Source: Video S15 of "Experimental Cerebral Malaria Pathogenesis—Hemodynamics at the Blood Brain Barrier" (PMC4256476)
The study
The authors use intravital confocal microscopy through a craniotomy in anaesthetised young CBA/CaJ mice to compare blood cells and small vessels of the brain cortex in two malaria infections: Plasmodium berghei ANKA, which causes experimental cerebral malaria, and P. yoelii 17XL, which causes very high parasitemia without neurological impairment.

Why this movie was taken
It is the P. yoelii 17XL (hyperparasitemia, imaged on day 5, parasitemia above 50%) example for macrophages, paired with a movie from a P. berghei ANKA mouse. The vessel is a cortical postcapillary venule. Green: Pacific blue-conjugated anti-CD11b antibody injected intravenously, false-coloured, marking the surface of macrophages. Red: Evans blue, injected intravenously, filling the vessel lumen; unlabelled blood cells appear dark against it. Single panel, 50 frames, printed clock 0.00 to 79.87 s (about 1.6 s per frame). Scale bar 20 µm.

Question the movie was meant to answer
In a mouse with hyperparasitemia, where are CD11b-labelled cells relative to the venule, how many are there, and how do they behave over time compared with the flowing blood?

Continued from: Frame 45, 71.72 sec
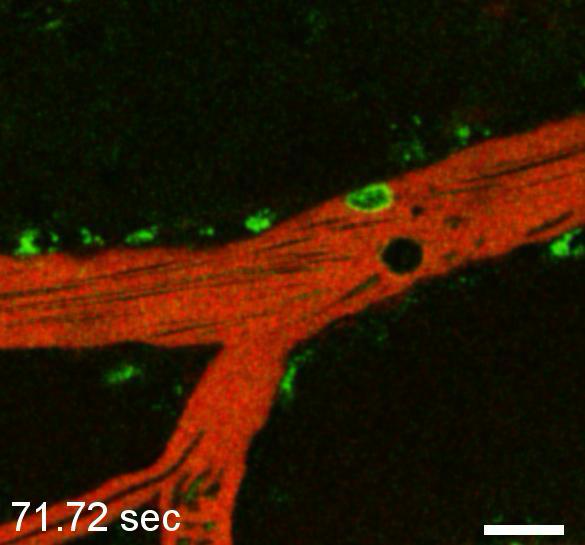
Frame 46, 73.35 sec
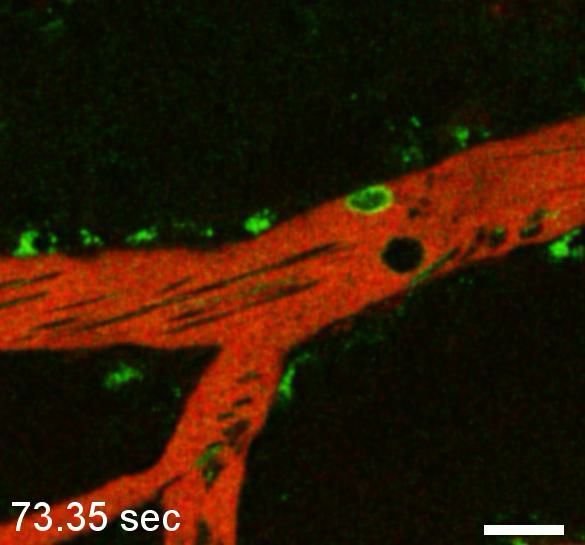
The branch's blood seems to keep its own lane after joining the trunk. Past the round cell, a loose file of four or five compact cells, each about 3–6 µm long, now lines the branch-side wall, while only faint, fine streaks cross the rest of the lumen there. A signal-bearing streak about 15 µm long slips through the gap between the round cell and that wall, just before the file. Cells may speed up as the gap narrows the stream and slow beyond it in the wall layer, but the gap is scanned at a slightly different moment, so a flow pulse could produce the same contrast.

In the larger branch, compact cells replace the plasma-rich stretch. One near the smaller branch's mouth has strong signal along one edge, less parasite-like than an internal spot, so a labelled leukocyte or fragment remains possible.

The nearer small dark body persists, but the one farther along can no longer be distinguished, weakening the idea that both were firmly attached. The CD11b-positive cell and round cell hold, with no bright-rimmed newcomer.

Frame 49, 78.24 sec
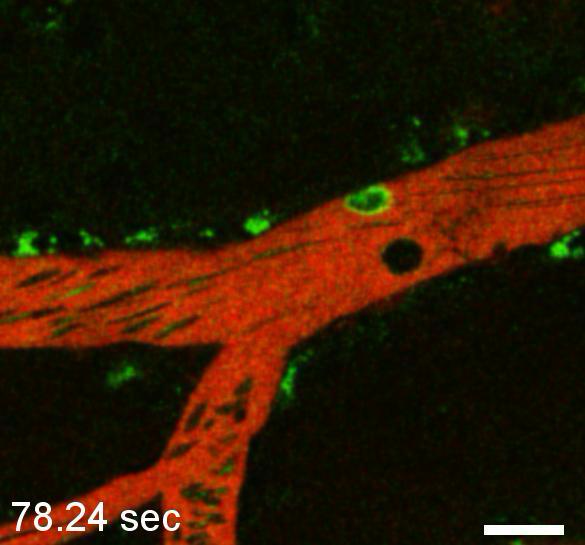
The smaller side branch briefly delivers a larger share of the red cells. Two parallel streaks fill it at 74.98 s; by 76.61 s it has nearly emptied and elongated cells lie along its own side of the larger branch, as expected of side-by-side laminar streams. By 78.24 s about a dozen compact cells, a few signal-bearing, spread across the larger branch, so that separation is not constant.

The file along the trunk wall past the round cell has largely dispersed within 5 s, so the blood lane I proposed was transient. One dark body, about 3–4 µm wide, holds almost the same place there from 76.61 to 78.24 s, while fine streaks cross the lumen. It may be a small cell or platelet caught briefly at the wall. The small body between the arrested cells has given way to a diffuse mottled shadow, perhaps material slightly out of focus.

The CD11b-positive cell and round cell show no clear net movement, and after 78 s of flow no bright-rimmed cell has joined them.

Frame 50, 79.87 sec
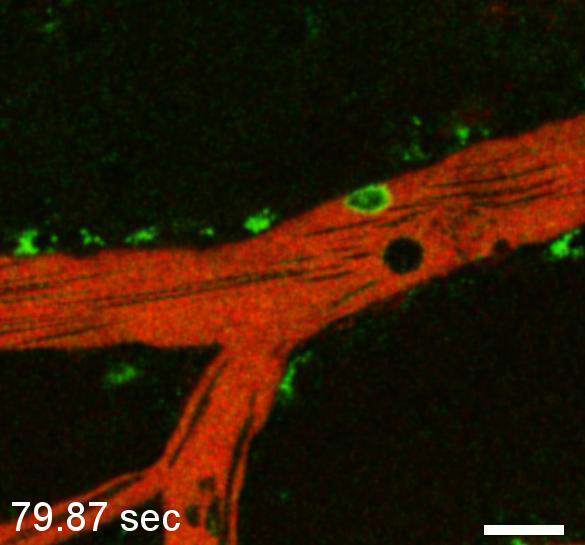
The venule ends the recording still perfused, with both luminal leukocytes still held. Red cells in the trunk and larger branch switch together from short, thick shapes to long, fine streaks, suggesting a shared speed pulse, though scan timing could contribute. The smaller branch carries a thin file again, and a streak about 25 µm long runs along its own side of the larger branch. Other streaks hug the opposite wall, leaving mostly plasma between them, as expected of poorly mixed laminar streams.

The dark body at the trunk wall has now held its place for 3.3 s, so brief attachment is more likely than slow passage. The mottled shadow just past the round cell also persists despite faster-looking flow alongside; loosely held platelets or debris are possible.

Over 80 s, this segment shows one firmly adherent, bright-rimmed CD11b-positive cell, one faintly rimmed round cell that crept about 6 µm along the trunk and has stood still since about 73 s, stationary extravascular patches, and no new bright-rimmed recruit. Parasitemia above 50% therefore did not visibly crowd this venule's wall with such cells, but one vessel cannot establish how general that is.

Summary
A cortical postcapillary venule collects blood from side branches, and its endothelium can hold leukocytes against flow. From 0.00 to 79.87 s, one oval, bright-rimmed CD11b-positive cell stays on the wall without visible rolling, crawling or detachment, so it is probably firmly adherent. A round cell with at most a faint CD11b rim is fixed through 21.19 s. It then creeps along the trunk, away from the branch mouth: about 1.5 µm by 39.12 s, 2 µm by 50.53 s, 5 µm by 68.46 s and 6 µm by 73.35 s, where it stops. Tissue at the same level and the CD11b-positive cell stay within about 1 µm, apart from brief tissue movements. A small dark body between the two cells appears at 53.79 s and creeps the same way until 74.98 s. Red cells, widely spaced in plasma, are replaced between frames. Supply from the branches fluctuates without narrowing, though scan timing also alters the cells' appearance. The venule stays perfused, with no gross Evans blue leak, as reported for whole brains in this infection [PMC3486917].

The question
Largely answered for this vessel. One bright-rimmed CD11b-positive cell lies inside the lumen against the endothelium, and no second one settles there. Roughly eight to ten irregular CD11b-positive patches sit just outside the vessel; they are probably perivascular macrophages, but patches are not a cell count. The bright cell and patches hold position while red cells rush past. Total numbers are uncertain, because this is one optical section of one vessel, fast cells smear, and CD11b also marks neutrophils and monocytes. In the paired P. berghei ANKA movie (Video S14), a field about 1.7 times larger holds more than a dozen rim-labelled cells, many unlabelled round ones and Evans blue around the vessels. Uninfected brain vessels also hold a few adherent myeloid cells [PMC4102563], so a single cell here need not be a response to infection.

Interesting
1. The round cell starts creeping at about 25–30 s, at roughly 0.07 µm/s, speeds up to about 0.17 µm/s between 49 and 72 s, then stops. This is far slower than monocyte rolling in infected brain venules [PMC4102563]. It could be crawling or slipping downstream on a weakening attachment. The displacement is fairly certain; the mechanism is not. Volumetric imaging with CD45, lymphocyte and monocyte markers, plus integrin blockade, could test this.

2. Some passing cells carry signal inside dark outlines while neighbours carry little (21.19, 50.53, 66.83 s). Parasite-related autofluorescence in infected red cells is possible, but confidence is low. Such cells are much rarer in the P. yoelii movies made with other antibodies (Videos S7, S11, S13), although detector settings may differ. P. falciparum-infected red cells brightened under ultraviolet light but not clearly at 400–405 nm [PMC11853592]. Labelled leukocytes, fragments or antibody bound to some red cells remain alternatives. Imaging without antibody and using fluorescent parasites would separate these.

3. Perivascular patches are bright from the start although the antibody was given intravenously and Evans blue shows no gross leak. Similar patches appear with the same antibody in Video S14 but not with the other antibodies in Videos S7, S11 and S13. This favours anti-CD11b binding or uptake over plain autofluorescence, though gain and imaging depth may differ. How the antibody reached them, by subtle leakage, uptake or surgical damage, is unknown. Isotype-control antibody, uninfected mice, thinned-skull imaging and CD206 staining could test this.

